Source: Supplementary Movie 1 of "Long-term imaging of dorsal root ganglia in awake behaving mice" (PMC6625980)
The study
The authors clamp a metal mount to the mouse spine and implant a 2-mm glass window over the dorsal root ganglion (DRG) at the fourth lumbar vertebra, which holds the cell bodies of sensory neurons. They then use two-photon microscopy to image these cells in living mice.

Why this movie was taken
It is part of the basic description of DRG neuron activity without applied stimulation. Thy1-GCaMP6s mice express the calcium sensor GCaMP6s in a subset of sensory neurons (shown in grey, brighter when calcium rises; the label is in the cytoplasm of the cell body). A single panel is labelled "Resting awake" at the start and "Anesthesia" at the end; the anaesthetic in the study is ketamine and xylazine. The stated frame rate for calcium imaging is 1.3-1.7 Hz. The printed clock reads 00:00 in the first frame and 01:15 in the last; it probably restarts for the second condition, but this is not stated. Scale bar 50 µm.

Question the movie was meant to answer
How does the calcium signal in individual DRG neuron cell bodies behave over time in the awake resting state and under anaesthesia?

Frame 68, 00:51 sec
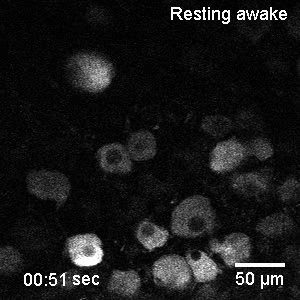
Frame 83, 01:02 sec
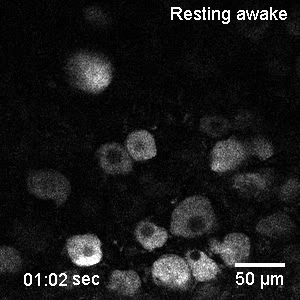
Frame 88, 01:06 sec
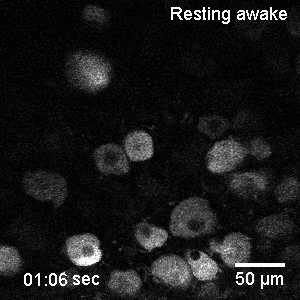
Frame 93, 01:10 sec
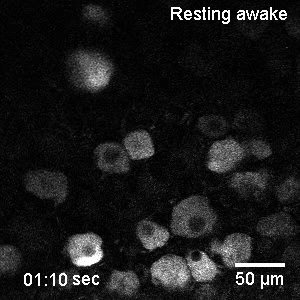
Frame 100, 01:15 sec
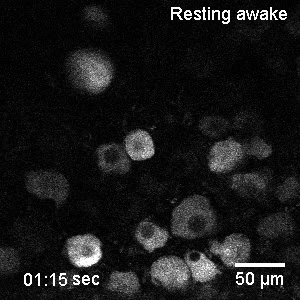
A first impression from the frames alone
The brightest neuron loses about half its signal under anaesthesia, suggesting its awake baseline was sustained activity. Seen: it rises by about 15 per cent to a peak near 0:53 and returns by 1:02. Under anaesthesia it starts at about half its awake level and stays flat, with outline and nucleus still sharp, while the neuron with the small dark nucleus stays as bright or brighter. Part of the awake cytoplasm is near the display limit, so the true fall may be larger. Inference: an apparently stable resting fluorescence can be tonic firing, as in a proprioceptor or slowly adapting afferent, so baseline-normalised analysis would call this cell inactive when awake. The changed focal plane is the main alternative.

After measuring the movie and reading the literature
Steadily bright sensory neuron dims by half under anaesthesia
One sensory neuron that looked almost steady in the awake mouse was half as bright in the anaesthetised recording while most neighbours kept their brightness, which hints, but does not prove, that its steady awake glow partly reflected continuous activity.

What cannot be tested comes first: this is one cell in one mouse, the optical plane shifted between the halves, and no other movie includes anaesthesia. Nerve block, recovery, a z-stack and cell identity are all missing.

The first reader's description is right. The brightest awake neuron, about 32 µm across, falls to 0.49 of its awake mean and stays flat, while the small-dark-nucleus cell is at 1.10 and 11 of 15 measured cells lie at 0.93-1.28. Unclipped cytoplasm falls to 0.40-0.51 and the nucleus to 0.37, so display clipping is not the cause. The awake rise is real, about 15% in unclipped cytoplasm, peaking near frame 71, and absent from most neighbours.

Is it calcium or optics? The bright cell's nucleus is larger and crisper under anaesthesia, so it is cut nearer its middle, which should not halve the cytoplasm. All 10 steady control cells keep 0.95-1.16 in matched discs, and five of them changed their internal pattern more than the bright cell did. But a control in awake mice went the other way. Between Movies 3 and 4, one day apart with a changed plane, 8 of 18 cells read at or below 0.53, and 2 of 18 still did after normalising to the field. In Movie 2, 0 of 21 did so from day 1 to day 2, but 5 of 13 by day 14. Such halving between sessions therefore does not require anaesthesia.

Other fluctuating cells give mixed support. The left-edge cell drops to 0.28 of its awake minimum, yet the bottom cell is at 0.89 and the most clearly flashing cell at 1.23. A hidden raised baseline is thus not a general property of the active cells here.

I rate lower resting calcium from lost sustained activity as the leading explanation, at about 45%. A changed section, slow baseline change and a direct drug effect remain open. Tonic spiking, and a proprioceptor or slowly adapting identity, are untested inferences.

Fig. 3c appears to show the same field and the dimmer cell, but only normalised traces. F0 is the lowest 2 s of each recording and activity means transients above 3 SD, so the analysis cannot see a constant elevated level; that limit follows from the Methods whatever caused this fall. The principle is known: lidocaine on the nerve revealed the true baseline of spontaneously active DRG neurons in inflamed, anaesthetised mice (PMC11017743). What is left as new is one nearly steady neuron in a resting awake mouse. The decisive experiment is the same nerve block, done awake, with z-stacks and unclipped intensity.

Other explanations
1) Different optical section or depth, about 25%. For: plane changed; bright cell has a steep internal gradient; in awake Movie 3 to 4 with changed plane 8 of 18 cells read <=0.53, 2 of 18 after normalising to the field median (session gain is unknown there). Against: bright cell is cut nearer its middle under anaesthesia; 10 of 10 in-field controls hold. A proxy from small awake plane changes predicts no fall (+7%, r=0.07), but it spans at most 0.17 of the full change, so it is weak.
2) Slow baseline change between sessions unrelated to anaesthesia, about 18%. For: awake cells fall to 0.3-0.5 over 1-3 weeks, one with its nucleus sharp. Against: 0 of 21 in one day; the text speaks of a 'pre-anesthesia awake state', but the interval for this movie is not stated.
3) Direct action of ketamine/xylazine, cooling or metabolism on this cell's resting calcium, about 10%; this movie cannot separate it from loss of drive. Against: most cells unaffected.
4) Gain, clipping or bleaching, about 2%. Against: stable neighbours, step at the join, clipping works the other way.

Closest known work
Nearest: PMC11017743 (opened in passages): in vivo GCaMP6s of L4 DRG in inflamed, anaesthetised mice; lidocaine on the nerve silenced spontaneous firing and 'revealed the true baseline level of calcium', and the authors argue SD-based scoring may undercount. Same: ongoing activity masks the true baseline of DRG somata. Left as new: a nearly steady cell in a resting awake mouse with no inflammation model, and anaesthesia rather than local block.
PMC11058805 (opened in passages): same group, awake against anaesthetised L4 DRG with the same F0 rule; fewer active cells under anaesthesia; raw baseline not reported in passages read.
PMC6709205 (opened in passages): GCaMP6s in parvalbumin DRG neurons, nerve-stimulated preparation in bath; treats resting fluorescence as an indirect measure of expression, the opposite reading.
PMC8964694 and PMC6391375 (found, not opened): hippocampus under anaesthetics; limb-position units in anaesthetised cat DRG.

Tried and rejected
Global gain change: rejected, 11 of 15 cells at 0.93-1.28. Clipping as cause: rejected, unclipped parts fall to 0.37-0.51. Repeated frames: none. Lateral drift: shifts under 1 px. General rule that active cells hide a raised baseline: not supported, the flashing cell is at 1.23 and the bottom cell at 0.89 of their awake F0-like levels. Rank correlation of awake variability with anaesthesia/awake ratio over 15 cells: rho -0.47, p 0.08, partly circular. Blurred top cell as support: rejected, out of focus. Awake plane proxy as decisive: rejected, range too small.

